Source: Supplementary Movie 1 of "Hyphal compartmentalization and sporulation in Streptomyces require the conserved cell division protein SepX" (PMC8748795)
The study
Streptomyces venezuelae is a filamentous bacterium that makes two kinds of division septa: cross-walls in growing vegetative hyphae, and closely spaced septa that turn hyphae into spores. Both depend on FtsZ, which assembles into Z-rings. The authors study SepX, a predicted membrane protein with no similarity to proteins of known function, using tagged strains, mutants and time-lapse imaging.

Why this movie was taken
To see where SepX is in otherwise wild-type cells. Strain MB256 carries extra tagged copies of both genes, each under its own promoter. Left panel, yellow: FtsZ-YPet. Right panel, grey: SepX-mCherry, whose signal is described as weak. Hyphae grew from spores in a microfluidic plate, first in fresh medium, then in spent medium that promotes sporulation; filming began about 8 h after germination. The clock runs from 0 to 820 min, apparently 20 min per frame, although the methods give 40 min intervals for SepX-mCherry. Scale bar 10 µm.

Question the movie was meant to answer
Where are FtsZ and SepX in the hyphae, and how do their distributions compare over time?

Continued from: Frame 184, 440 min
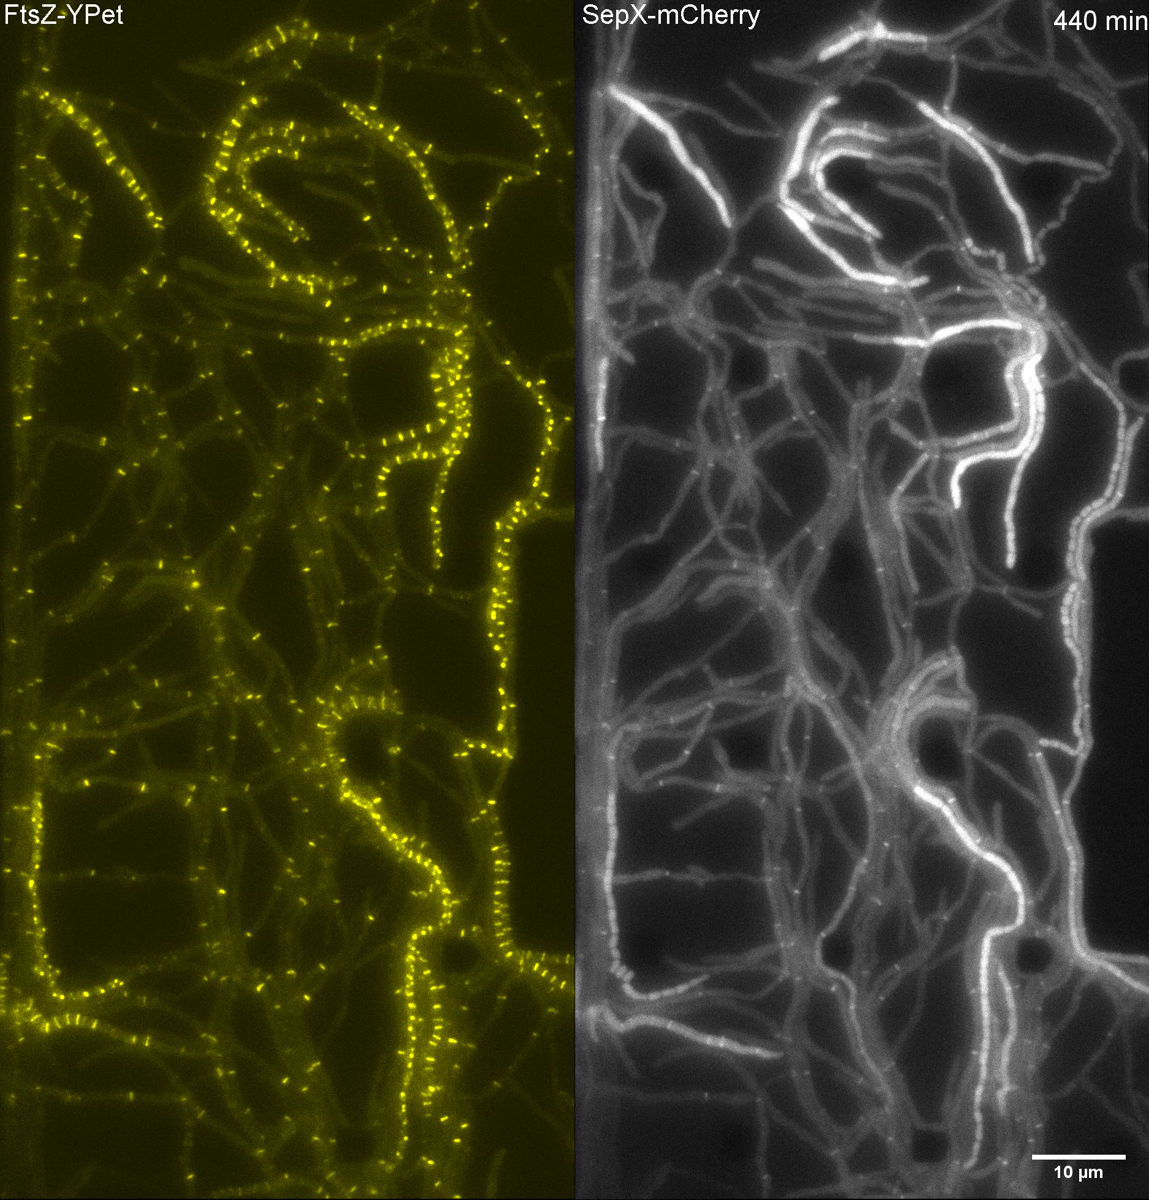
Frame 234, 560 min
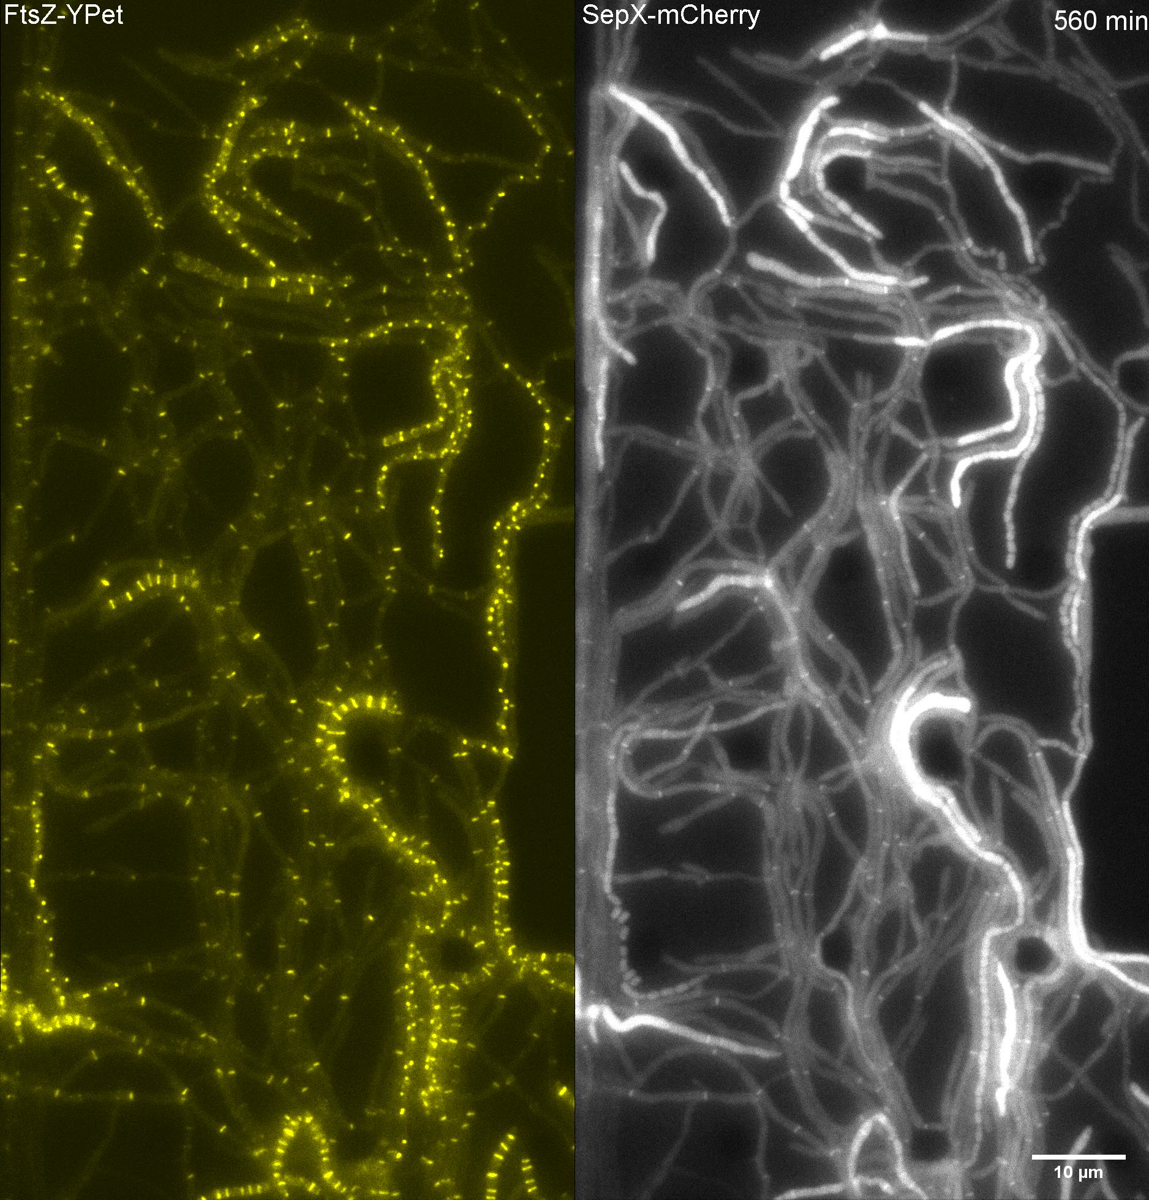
The older chains are now separating into individual probable spores while fresh compartments still enter the programme. In the far-edge hypha, SepX-mCherry fades slowly, and the shifting and tilting of prespore units, first seen at the bend, spreads up the chain through about 560 min, further evidence that septa have closed and neighbours are losing attachment. The long interior ladder is a stage behind: its SepX stripe becomes segmented from about 480 min, but it dims little and mainly loses contrast against brighter neighbours.

In the neighbouring hook-shaped hypha, Z-rings already visible at 440 min sharpen, and SepX then climbs steeply until about 540 min, when it reaches the display limit, stopping abruptly at the hook's end. The hypha beside the interior ladder fills with SepX just as its neighbour breaks into units, again pointing to control within each compartment. New ladders form on the arched branches to the left and at the bottom.

In the curled upper hyphae, FtsZ bars have broken into separate spots that are still bright, and SepX stays high, so SepX loss is probably not an immediate consequence of ring disassembly. Isolated vegetative Z-rings and SepX foci persist elsewhere.

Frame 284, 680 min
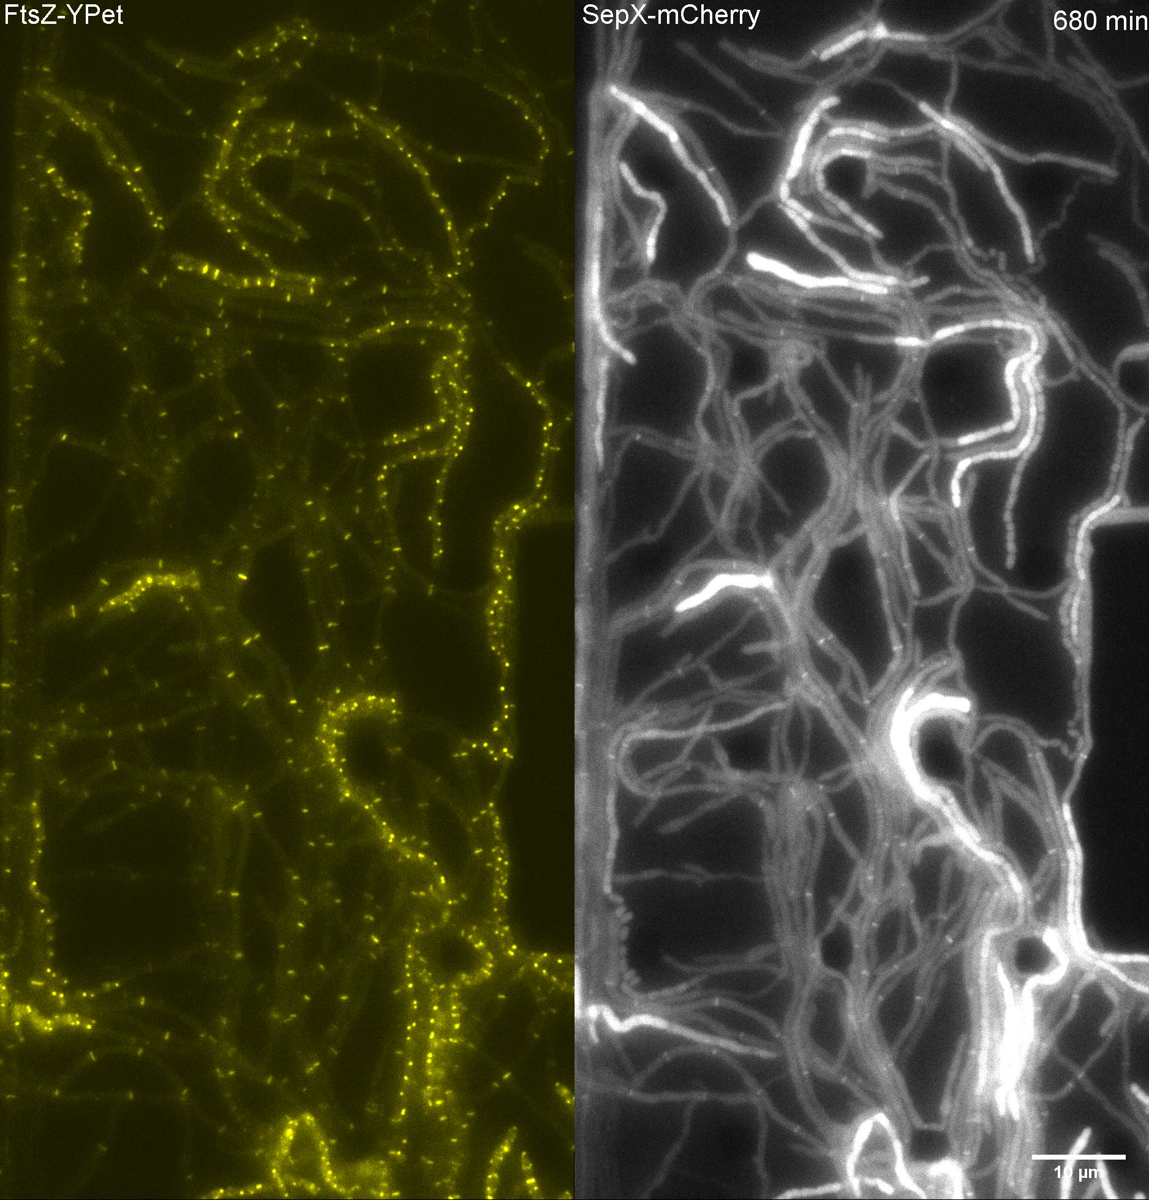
The mycelium is still recruiting compartments into sporulation, while segments that started earlier pass from ring assembly to ring loss. In the short horizontal hypha below the curled group, weak bars sharpen into thick Z-rings by about 600–640 min, and SepX-mCherry climbs over the same period, reaching the display limit by about 640 min. SepX also rises in the arched left branch, the bottom arch and the loop and bundle beside the central hook, spreading among adjacent hyphae there at different times. The arched left branch runs ahead: its full-width Z-rings break into clustered spots by 680 min.

In the hook, FtsZ changes from full-width bars to small spots while SepX stays high. The rings are probably constricting or disassembling during septum closure, and SepX again outlasts them; its signal is at the display limit, so its apparent continuity cannot exclude bands or gaps. The curled upper hyphae also retain SepX, so its loss takes much longer there than in the first segments, and perhaps depends on later spore maturation.

The far-edge chain remains broken into displaced units. Isolated Z-rings and SepX foci persist in the vegetative hyphae, many of which remain unconverted.

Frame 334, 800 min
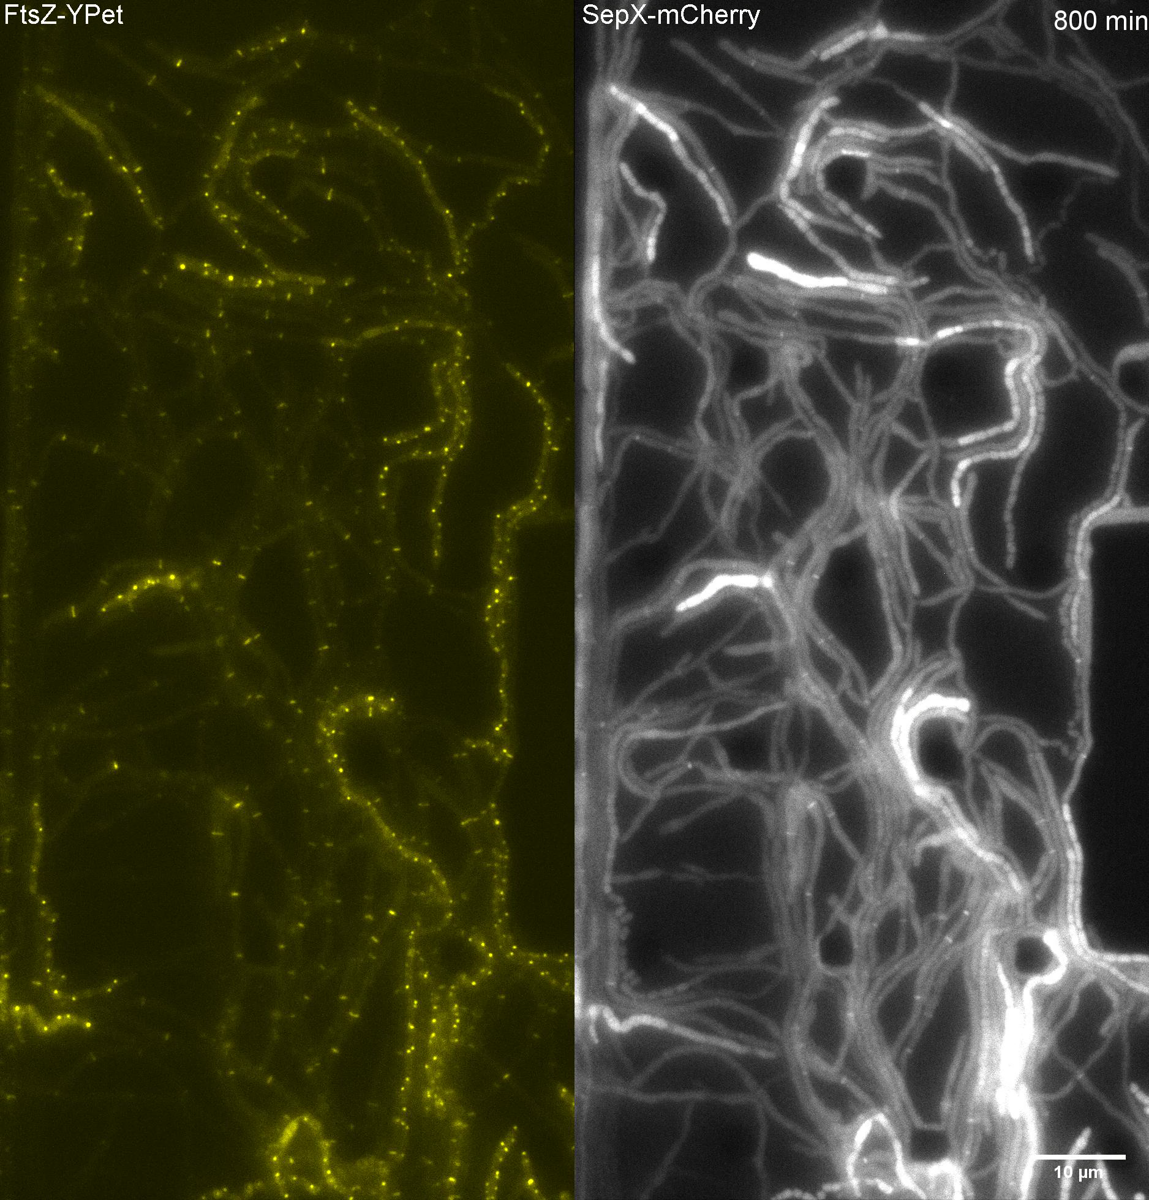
The mycelium has largely stopped growing and now mainly completes division programmes already under way, since tips and branches barely move and few new ladders form. In the short horizontal hypha below the curled group, the thick Z-rings break down into uneven spots, mostly between about 700 and 740 min, while SepX-mCherry stays high. The arched left branch, whose rings had already broken up, keeps its SepX too, so SepX again outlasts the organised rings. The curled hyphae lose only about a fifth of their SepX, increasingly in short units, consistent with prespore compartments.

In the hook, SepX declines only slightly, mainly along its lower arm, while its FtsZ spots dim; the signal is still partly at the display limit, so the fall may be underestimated. The lower bundle is the main exception, with SepX still spreading into an adjoining stretch.

FtsZ-YPet also weakens in vegetative hyphae, where about half of the isolated Z-rings seen at 680 min remain visible. Nutrient depletion may be reducing ring assembly, but bleaching could contribute to such a general decline. Sparse SepX foci persist there, still consistent with SepX at cross-wall sites.

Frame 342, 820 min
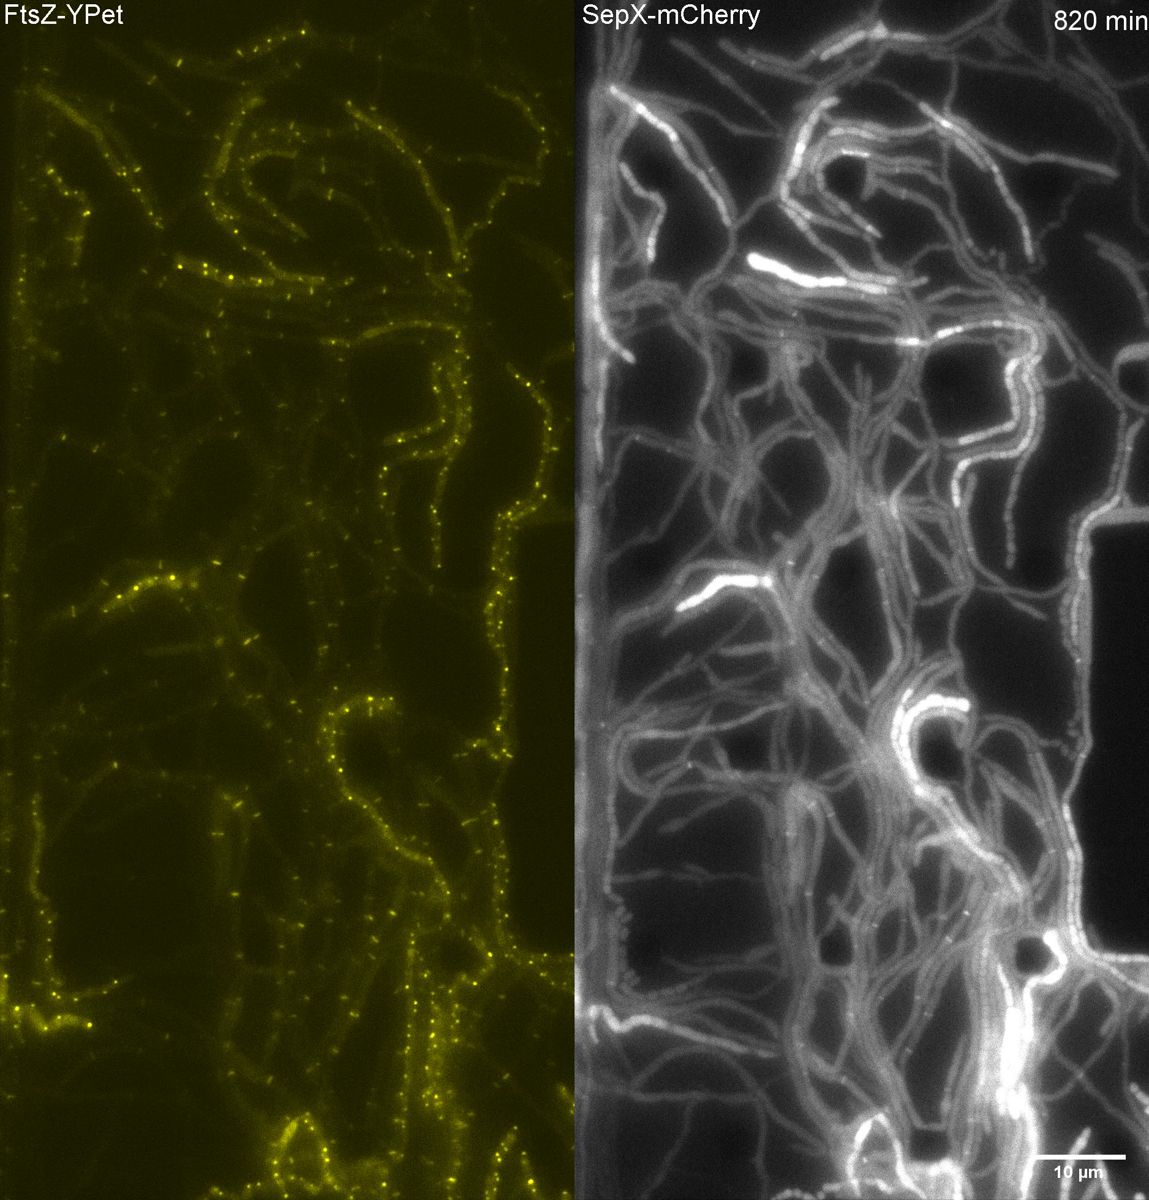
The mycelium is almost static over this last interval: tips barely move and no new ladder appears. The late compartments are slowly completing septation. In the hook, the SepX-mCherry stripe eases slightly and thin dark breaks show more clearly along its curve, while FtsZ-YPet remains as small spots on a diffuse background. This fits septa dividing the hypha into prespores, though the change is small. The short horizontal hypha, arched left branch and lower bundle keep high SepX, so they have not reached the loss stage seen in the first segments.

In the vegetative hyphae, persistent SepX foci include short bars spanning single hyphae, as expected for protein held at cross-wall sites.

Overall, SepX coincides with many isolated Z-rings. In sporulating compartments it accumulates broadly after ladders begin to form, with weak bands on the rungs while these mature; the bands fade as the rungs break into spots, the broad signal outlasts the organised rings, and it declines gradually in the earliest segments. Colocalisation alone cannot show whether SepX helps build or stabilise Z-rings; the mutants must test that.

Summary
Streptomyces venezuelae uses FtsZ for two kinds of division: isolated Z-rings that direct cross-walls in growing hyphae, and ladders of rings that turn hyphae into spore chains. At 0 min the mycelium is vegetative, with scattered Z-rings and faint SepX foci. By 40–60 min the first segments assemble a ladder, and SepX-mCherry rises along their whole length, mostly after the first bars appear, with weak crossbands on the rungs as these sharpen. Other segments repeat this order on their own schedules, notably around 140–200, 240–320 and 440–680 min, while neighbouring hyphae stay vegetative. FtsZ bars then break into uneven spots, probably as septa close, the SepX bands fade, and the broad SepX signal stays high. In the first segments SepX declines gradually from about 220 min as outlines become wavy; in the far-edge hypha, prespore units tilt apart from about 420–440 min. By 800–820 min growth has nearly stopped, FtsZ-YPet is weak, and several late segments still hold high SepX.

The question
The movie largely answers the question of where, but not why. In vegetative hyphae, FtsZ forms isolated rings and SepX forms foci or short crossbands at roughly half to two thirds of them up to 320 min (0, 80, 200 and 320 min); the rest lack a detectable SepX partner. In sporulating hyphae, FtsZ forms ladders, whereas SepX rises later, mostly spread along the hypha and probably on the membrane, with weak bands on the rungs as they mature (60–100 min in the first ladder, 140–240 min beside the gap, 260–320 min in several others). Bleed-through is an unlikely cause, since in the first ladder the bands vanish by 200 min while FtsZ is still bright; extra membrane at ingrowing septa could contribute. The brightest crossbands at 440 min are probably cross-walls. SepX outlasts organised rings (200–440 and 680–820 min), but late stripes reach the display limit, hiding fine structure. The movie cannot show what SepX does, and the tagged proteins come from extra gene copies.

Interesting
1. SepX reaches half its rise about 25–50 min after the Z-ring ladder does. It may be induced with a later developmental programme, or slow mCherry maturation, about 60–80 min in E. coli (PMC3796512), may create the delay. I am confident of the visible order but not its cause. Swapping the fluorophores and adding a sepX promoter reporter would test it.

2. Adjacent segments sporulate hours apart, with sharp boundaries, although they share the medium. Cross-walls may isolate developmental regulators. I am fairly sure of the asynchrony, less of the mechanism. Membrane staining, a developmental reporter, and a strain lacking cross-walls (an ftsZ-null strain makes neither septum, so only the reporter's spread would be read) would test it.

3. SepX falls to half its peak rise about five hours after it appeared in the first long segment, but the curled hyphae still hold most of theirs after about eight. Loss may depend on spore maturation or on degradation that slows as nutrients run out. I am moderately sure, since overlap, bleaching and the display limit complicate intensity. Blocking synthesis, protease mutants and a spore-maturation marker would help.

